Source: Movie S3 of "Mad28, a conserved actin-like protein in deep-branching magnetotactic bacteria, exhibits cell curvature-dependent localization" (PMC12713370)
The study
Magnetotactic bacteria make magnetosomes, organelles that each hold a magnetic crystal. The actin-like protein MamK is involved in positioning them. Solidesulfovibrio magneticus RS-1 encodes MamK and a second actin-like protein, Mad28. The authors ask whether the two have the same or different roles by expressing each in another species, Magnetospirillum magneticum AMB-1, lacking its own mamK gene.

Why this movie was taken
It is the low-magnification, long recording of one of these strains: live AMB-1 ΔmamK cells co-expressing MamK from RS-1 and MamC-GFP from a plasmid. GFP fluorescence (green) marks the magnetosomes; MamK itself is not labelled. GFP is overlaid on bright-field (grey), which shows the cell bodies. Single panel, inclined laser (HILO) illumination, one image per minute for 1 h; the printed clock is h:min:s. A red scale bar is at lower right; its length is not given in the text available.

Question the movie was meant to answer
How do the GFP-labelled magnetosomes behave inside these cells over one hour, and does their position or arrangement change?

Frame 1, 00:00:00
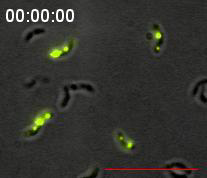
Each AMB-1 cell builds magnetosomes, inner-membrane compartments a few tens of nanometres across, each holding a magnetite crystal. They work as a compass needle only when lined up, so that their small magnetic moments add together and turn the swimming cell along the field. In wild-type AMB-1, other work shows MamK filaments running beside the chain. These filaments turn over through ATP hydrolysis and keep the magnetosomes in place; without MamK, most cells have scattered groups that wander on a timescale of minutes (PMC5550748). Here RS-1 MamK replaces the missing MamK, so the recording tests whether a distant relative's filament can hold AMB-1 magnetosomes in place. The host is not free of actin-like filaments, however: AMB-1 also encodes a MamK-like protein, which probably forms thin filaments even in ΔmamK cells (PMC2818848). MamC-GFP, a magnetosome membrane protein, reports where the magnetosomes are.

At the start, four cells carry clear MamC-GFP, concentrated in two or three foci along the cell body rather than one even line. One cell has a large mass toward one pole with a smaller focus beside it; another has three foci in a row; two have separated pairs. Each focus is probably several magnetosomes too close to resolve, though protein aggregates could look similar. The neighbouring cells lack clear signal, probably through plasmid loss or weak expression. One frame cannot show whether these groups are anchored or mobile.

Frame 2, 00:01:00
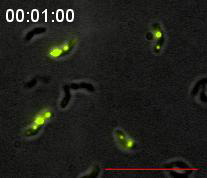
The magnetosome groups hold their places over this first minute. In all four labelled cells the MamC-GFP foci keep their number, order and spacing: the large polar mass and its smaller neighbour stay just as far apart, the row of three stays in sequence, and both separated pairs stay separated. The slight displacement shared by all four cells is drift, not transport inside them. A faint extra spot near the far pole of the three-focus cell is clearer now, but a small focus change, also visible in the unlabelled cells, could explain it.

In AMB-1 lacking MamK, untethered groups wander by roughly a tenth of a cell length or more each minute, large bright ones least (PMC5550748), so something is probably restraining these groups. RS-1 MamK filaments are one candidate. AMB-1 magnetosomes also remain continuous with the inner membrane, but that connection does not stop them wandering when MamK is absent, so it is a weaker candidate. Large clusters move slowly anyway, so one quiet minute cannot credit MamK. Slower rearrangement could still emerge over the hour.

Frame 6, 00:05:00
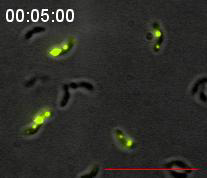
The magnetosome groups stay put for four more minutes. In each labelled cell the MamC-GFP foci keep their order and spacing at every one-minute image, with no excursion and return, so the groups look confined rather than slowly wandering. The faint spot near the far pole of the three-focus cell is less distinct again while the bright-field contrast changes, which favours a focus change over a new magnetosome group.

The two separated pairs also neither close up nor spread. Crystals attract one another magnetically, but that pull falls off steeply with distance, so it is probably too weak to draw groups together across such gaps against whatever holds them.

That hold could be RS-1 MamK filaments. In wild-type AMB-1, photobleaching puts the half-time of MamK-GFP recovery at about 3.5 minutes, with wide variation between cells (PMC13170167). If RS-1 MamK exchanges as fast, which is unknown, a good part of each filament could already have been renewed without carrying the groups along.

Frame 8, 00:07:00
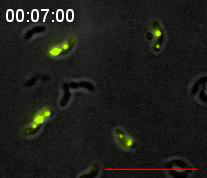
The magnetosome groups remain in place, with no visible rearrangement over these two minutes. In all four labelled cells the MamC-GFP foci keep their number, order and spacing, and the separated pairs neither merge nor split. The large polar mass looks slightly more lobed, but the unlabelled cells change contrast at the same time, so a focus shift explains this better than magnetosomes regrouping inside it.

The cells also show no visible elongation or constriction. AMB-1 takes hours to double (6 to 10 hours in similar live imaging, PMC5550748), so growth and division are not yet moving the groups apart, and the stillness so far reflects how magnetosomes are held in a cell of nearly constant shape. Seven minutes is about two of the recovery half-times measured for AMB-1's own MamK. This stability therefore fits RS-1 MamK filaments that either exchange subunits in place or stay fixed, and it cannot tell them apart.

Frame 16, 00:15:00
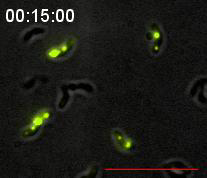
The magnetosome groups are still held in place, and the hold has now lasted a quarter of an hour. Within each labelled cell the MamC-GFP foci keep their order and spacing over these eight minutes. The small net shift is shared by labelled and unlabelled cells, so it is drift of the field rather than transport.

The faint spot near the far pole of the three-focus cell is visible again at the same site. It sits at the centre of a dark ring in the cell body and comes and goes with the bright-field contrast, so it may be a small, stationary magnetosome group or simply a focus effect of the cell end; it is too faint to decide.

Fifteen minutes is several times the recovery half-time of about 3.5 minutes measured for AMB-1's own MamK (PMC13170167). If RS-1 MamK exchanges at a similar rate, which this movie cannot show, its filaments could be renewing subunits without carrying magnetosomes along; in wild-type AMB-1 the bleached stretch of filament mostly recovers in place. Static filaments would look the same.

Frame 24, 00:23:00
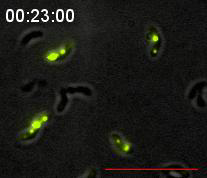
The magnetosome groups remain fixed within their cells for eight more minutes. In every labelled cell the main MamC-GFP foci keep their order and spacing, and the shift shared with unlabelled neighbours is again drift. The faint far-pole spot in the three-focus cell stays at its site, still too weak to call a magnetosome group. No group visibly splits, merges or travels, though exchange of single magnetosomes within a bright mass would be hidden.

The continued stillness adds another explanation to weigh. In other bacteria, large particles move less when metabolism falls because the cytoplasm becomes more glass-like. AMB-1 prefers low oxygen, so mounted cells may be stressed, and these still show no clear growth or division. RS-1 MamK filaments could be holding the groups, but a stiffened cytoplasm might contribute. With similar inclined-laser imaging, other work saw AMB-1 cells grow and divide and saw magnetosomes move in cells lacking MamK (PMC5550748), so this kind of imaging does not by itself freeze the cytoplasm. The state of these particular cells remains untested.

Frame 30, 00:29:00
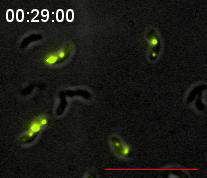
The magnetosome groups stay anchored in their cells through nearly half an hour. In all four labelled cells the MamC-GFP foci shift together with the unlabelled neighbours while keeping their order and spacing, so this is field drift again. The bright masses look slightly smaller, but the summed MamC-GFP signal of those two cells does not fall, so a focus change explains this better than bleaching or magnetosomes leaving; no new focus appears elsewhere.

The stillness also shows that holding magnetosomes and gathering them are separable. Whatever restrains these groups has not drawn them into one continuous line, and the gaps along the cell body persist. If RS-1 MamK is responsible, it may stabilise existing groups without closing those gaps, perhaps because it fits AMB-1's partner proteins imperfectly. That remains a guess, although in the related *Magnetospirillum gryphiswaldense* RS-1 MamK restores chains only partly and forms short filaments or patches (PMC10653835). Here filaments are unlabelled, and dim magnetosomes could bridge the gaps unseen beside such bright foci. The cells still show no clear growth or division that would force the groups to redistribute.

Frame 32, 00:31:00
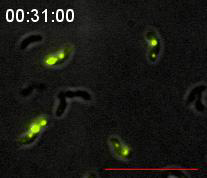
The magnetosome groups remain held past the half-hour, with no rearrangement over these two minutes. In all four labelled cells the MamC-GFP foci keep their order and spacing while shifting slightly together. In the three-focus cell, the smallest main focus blends a little more into its bright neighbour, but its centre does not move closer, so a slight blur explains this better than a merger.

The smaller, dimmer groups are as still as the large masses, including the minor member of each separated pair. This is the more telling observation: in AMB-1 lacking MamK, small foci roam the cell while large bright ones stay put or creep (PMC5550748), so a motionless large mass says little, but motionless small groups point to a restraint. Membrane connection did not supply that restraint in those cells, which favours tethering by RS-1 MamK filaments here. Brightness is only a rough guide to size, however, and a stiffened cytoplasm could still trap both.

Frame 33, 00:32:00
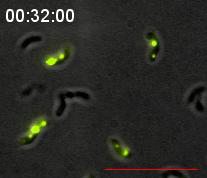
The magnetosome groups do not move over this minute. All four labelled cells keep their MamC-GFP foci in the same order and at the same spacing, with only a slight shift shared by all the cells. Labelled and unlabelled cell outlines sharpen together, so the focal plane has changed rather than the cells.

The large polar mass is not round: it is about one and a half times as long as it is wide, roughly along the cell's long axis, as it has been since the start. It is therefore probably several magnetosome groups packed in a short row rather than one compact cluster, although its centre is too bright to resolve and an elongated clump of protein could look alike. RS-1 MamK could align magnetosomes locally while leaving gaps between groups.

Weak signal also fills parts of the labelled cell bodies beyond the foci. It is probably MamC-GFP not concentrated on magnetosomes, since only about 40% of this fusion was recovered with magnetosomes in other work (PMC5550748), or out-of-focus glow, so it cannot be counted as dim magnetosomes bridging the gaps.

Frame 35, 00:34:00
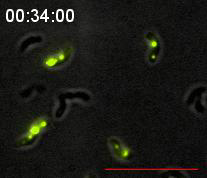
The magnetosome groups stay where they were for two more minutes: in all four labelled cells the MamC-GFP foci keep their order and spacing, with only the small shift shared by every cell. The faint far-pole spot in the three-focus cell returns at its earlier site while cell outlines soften across the field. Its link to the bright-field focus leaves open whether it is magnetosomes at all.

The large polar mass also keeps its orientation. Its long axis has stayed within a few degrees, roughly along the cell's long axis, since the recording began. A cluster held at a single point could pivot, so this mass is probably restrained at several places, perhaps along an RS-1 MamK filament. Confinement by the narrow cell or a stiff cytoplasm could also prevent turning, and turns between the one-minute images would be missed.

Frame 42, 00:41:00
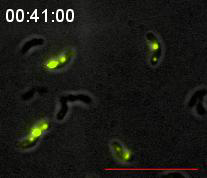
The magnetosome groups stay anchored for seven more minutes. Within each labelled cell, the MamC-GFP foci keep the same spacing and direction from one another, while all the cells, labelled and unlabelled, drift together by a similar amount.

The time elapsed now says more than this interval alone. Free wandering spreads with the square root of time, so over about 40 minutes a slowly diffusing group should stray roughly six times as far as in one minute. In AMB-1 lacking MamK even the slowest groups would by then cross a large part of the cell (PMC5550748). Here groups within a cell shift against each other no more than groups in separate cells do, by only a few percent of a cell length, which is the limit of this measurement. The groups therefore look confined rather than merely slow. A tether explains this well, most simply RS-1 MamK filaments, but caging in a stiff cytoplasm would also confine them. The cells still show no clear elongation or constriction that would test the hold.

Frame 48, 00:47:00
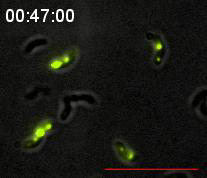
The magnetosome groups neither spread nor travel over these six minutes. All four labelled cells keep their MamC-GFP foci at the same spacing and orientation while the whole field drifts. The smaller focus of one separated pair looks dimmer against its cell's diffuse glow, but it has not moved, so bleaching or a focus change is likelier than magnetosomes dispersing.

This stillness also bears on directed transport. In the related *Magnetospirillum gryphiswaldense*, treadmilling MamK carries chains from the pole toward midcell at 18 nm per minute (PMC5059902), which over 47 minutes would cover a visible fraction of a cell length. Here the large polar mass has stayed polar, so RS-1 MamK is probably not moving it this way. That matches the host: in wild-type AMB-1 the chain stays put even through division, with no such repositioning (PMC5550748). The *gryphiswaldense* transport also accompanies division, which these cells have not shown.

The round dark body at one labelled cell's pole is not budding off: it stays fixed in the image while the cell drifts past, so it is probably an optical artefact.

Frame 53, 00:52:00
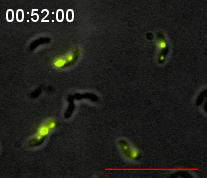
The magnetosome groups remain anchored for five more minutes. In all four labelled cells the MamC-GFP foci keep their spacing and direction while drifting with the unlabelled neighbours. The small focus that had looked dim in one separated pair is still distinct at its site, so that group has not dispersed. The round dark body now lies clear of the cell that drifted away from it, confirming that it is no bud. An out-of-focus unlabelled cell appears more broken in two, but that gap comes and goes from minute to minute and is not evidence of division.

Other work helps weigh the explanations. With similar live imaging, about 70% of AMB-1 cells lacking MamK had magnetosomes that wandered, and with filaments that cannot turn over some magnetosomes were fixed while others repeatedly let go and reattached (PMC5550748). Membrane connection alone is therefore insufficient there. The stillness here, especially of the small groups, probably means RS-1 MamK substitutes in holding them, though a stiffened cytoplasm in these particular cells is not excluded.

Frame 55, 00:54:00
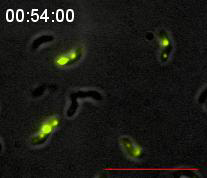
The magnetosome groups stay anchored for two more minutes. In all four labelled cells the MamC-GFP foci keep their spacing and direction while the cells drift together with their unlabelled neighbours. The apparent gap in the out-of-focus unlabelled cell partly fills in again, so that cell has not divided.

The hold also looks equally firm across cells of very different brightness. The dimmest cell, with one weak and one moderate focus over diffuse signal, keeps its groups as still as the brightest. Heavy MamC-GFP accumulation, which might glue magnetosomes into immobile clumps, is therefore an unlikely general cause of the stillness. If MamC-GFP brightness roughly follows how much RS-1 MamK the same cell makes, which is a guess because MamK is unlabelled, even modest amounts may be enough to hold the groups. Membrane attachment and a stiffened cytoplasm, which need not depend on expression level, would also fit this uniformity.

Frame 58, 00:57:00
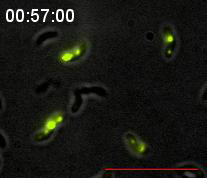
The magnetosome groups stay anchored for three more minutes, moving only with their cells. All four labelled cells drift by nearly the same amount, and their MamC-GFP foci keep their spacing and direction from one another. The gap in the out-of-focus unlabelled cell reopens and then partly closes, again giving no evidence of division.

The persistent gaps between groups need a more careful reading. In wild-type AMB-1, other work finds crystal-bearing magnetosomes in separated subchains, with empty magnetosomes between them and the proteins McaA and McaB helping to set this spacing (PMC9512821). MamC-GFP mainly marks the crystal-bearing ones (PMC5550748), so empty magnetosomes could lie unseen in the gaps. The gaps therefore do not by themselves support my 29-minute guess that RS-1 MamK fits its AMB-1 partners poorly. They could partly reflect the host's own arrangement, although these large, bright masses may also be clumps that a normal chain would lack. Holding groups in place therefore remains better supported here than any role for RS-1 MamK in spacing them.

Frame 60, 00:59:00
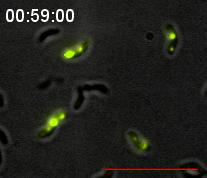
The magnetosome groups are still anchored at 59 minutes. In all four labelled cells the main MamC-GFP foci keep their spacing and direction while the cells drift together. The minor focus of the dimmest cell fades without moving, alongside a focus change, so this does not show magnetosomes dispersing.

Since the start, no group visibly travels, merges or splits, and no labelled cell clearly grows or divides. If RS-1 MamK provides the hold, as seems probable, it must engage AMB-1 magnetosomes despite the distance between the species, either directly or through host proteins. In *M. gryphiswaldense*, MamJ links magnetosomes to MamK; whether AMB-1's MamJ or LimJ serves RS-1 MamK here is a guess. RS-1 MamK worked only partly in *M. gryphiswaldense*, where a poor fit to such partners was suggested (PMC10653835). AMB-1's own MamK-like filaments might also help, though they do not stop the wandering in cells lacking MamK. The movie cannot show whether the filaments turn over, and matched cells lacking MamK remain the key comparison. How groups are passed to daughter cells was not tested.

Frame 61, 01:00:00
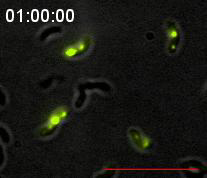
The magnetosome groups finish the hour still anchored. Over this last minute all four labelled cells and their unlabelled neighbours step together by about a tenth of a cell length, and the MamC-GFP foci ride along, keeping their spacing and direction. The minor focus of the dimmest cell and the large polar mass look slightly softer as cell outlines blur, so focus explains this better than magnetosomes regrouping.

That shared step also sets a limit on the stillness. It is easy to see, so a group moving this far inside its cell would have stood out. Across the hour the spacing between groups changes by no more than about 4%, a slight widening that could be blur or the first hint of cell growth. Shifts of a magnetosome diameter or so would be hard to detect, and RS-1 MamK could allow such local jostling, or exchange its subunits, unnoticed. The movie therefore supports stable positioning at the scale of groups. RS-1 MamK is the probable cause, but individual magnetosomes within each group may be less fixed.

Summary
AMB-1 builds magnetosomes on its inner membrane, and they must be held in place to act together as a compass needle. In wild-type AMB-1, other work shows MamK filaments supporting the chain; here RS-1 MamK replaces it, although AMB-1 also encodes a MamK-like protein (PMC2818848). At 00:00, MamC-GFP marks two or three main magnetosome groups in each of four cells, separated by gaps rather than forming one even line. Through 15, 32 and 52 minutes to 1:00:00, the groups keep their order, spacing (within about 4%) and orientation within each cell. No group visibly travels, merges or splits, while labelled and unlabelled cells drift together. Dimming and softening of some foci track focus changes or possible bleaching, not dispersal. No labelled cell clearly grows or divides. Because displacement does not build up over the hour, the groups look confined rather than slowly diffusing. RS-1 MamK filaments are the probable restraint. Membrane connection alone does not hold magnetosomes in AMB-1 lacking MamK (PMC5550748); a stiffened cytoplasm could contribute.

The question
The magnetosome groups stay in place for the hour: neither their position within the cell nor their arrangement visibly changes. The movie answers this clearly for whole groups in these four cells; comparing 00:00, 15, 32, 52 minutes and 1:00:00 shows it best. The small, dim groups are the stronger evidence, because in AMB-1 lacking MamK small foci roam while large bright ones often stay put (PMC5550748). It answers only partly for individual magnetosomes, because small shifts or exchange inside bright masses, and excursions between one-minute images, would be missed. It does not show that RS-1 MamK causes the stability, since MamK is unlabelled and no cells lacking it appear here. The companion recordings help. High-magnification cells with RS-1 MamK are equally still for 14 minutes, whereas with Mad28 one of three cells rearranges its foci from minute to minute, another changes less and one holds a steady bright focus. In the hour-long Mad28 recording many bright groups also stay still, though at least one group shifts. Stillness of large groups alone therefore does not separate the two proteins. Inheritance at division was not tested.

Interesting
First, the groups stay separated by gaps while held still. RS-1 MamK might anchor magnetosomes without gathering them, or the gaps might reflect AMB-1's own spacing, with empty magnetosomes that MamC-GFP marks poorly between crystal-bearing ones. The gaps are clear between bright groups; their cause is uncertain. Electron cryotomography of this strain and wild type, with and without McaA and McaB, would test this.

Second, the large polar mass is elongated along the cell axis and keeps that orientation all hour. It may be a short row held at several points. I am confident of the fixed orientation, less of the row, because the mass is too bright to resolve. Correlating super-resolution imaging with electron microscopy would separate magnetosomes from protein clumps.

Third, labelled cells show no clear growth for an hour. Doubling in 6 to 10 hours, as in similar imaging (PMC5550748), would lengthen a cell by only about a tenth, so slow growth could go unnoticed; the slight widening between groups would fit it but could be blur. Stressed, stiffened cytoplasm could also immobilise groups, though the moving foci in a companion Mad28 cell argue against this being general. My confidence in either explanation is low. Tracking inert particles, and imaging dividing cells at low oxygen beside ΔmamK controls, would test it.

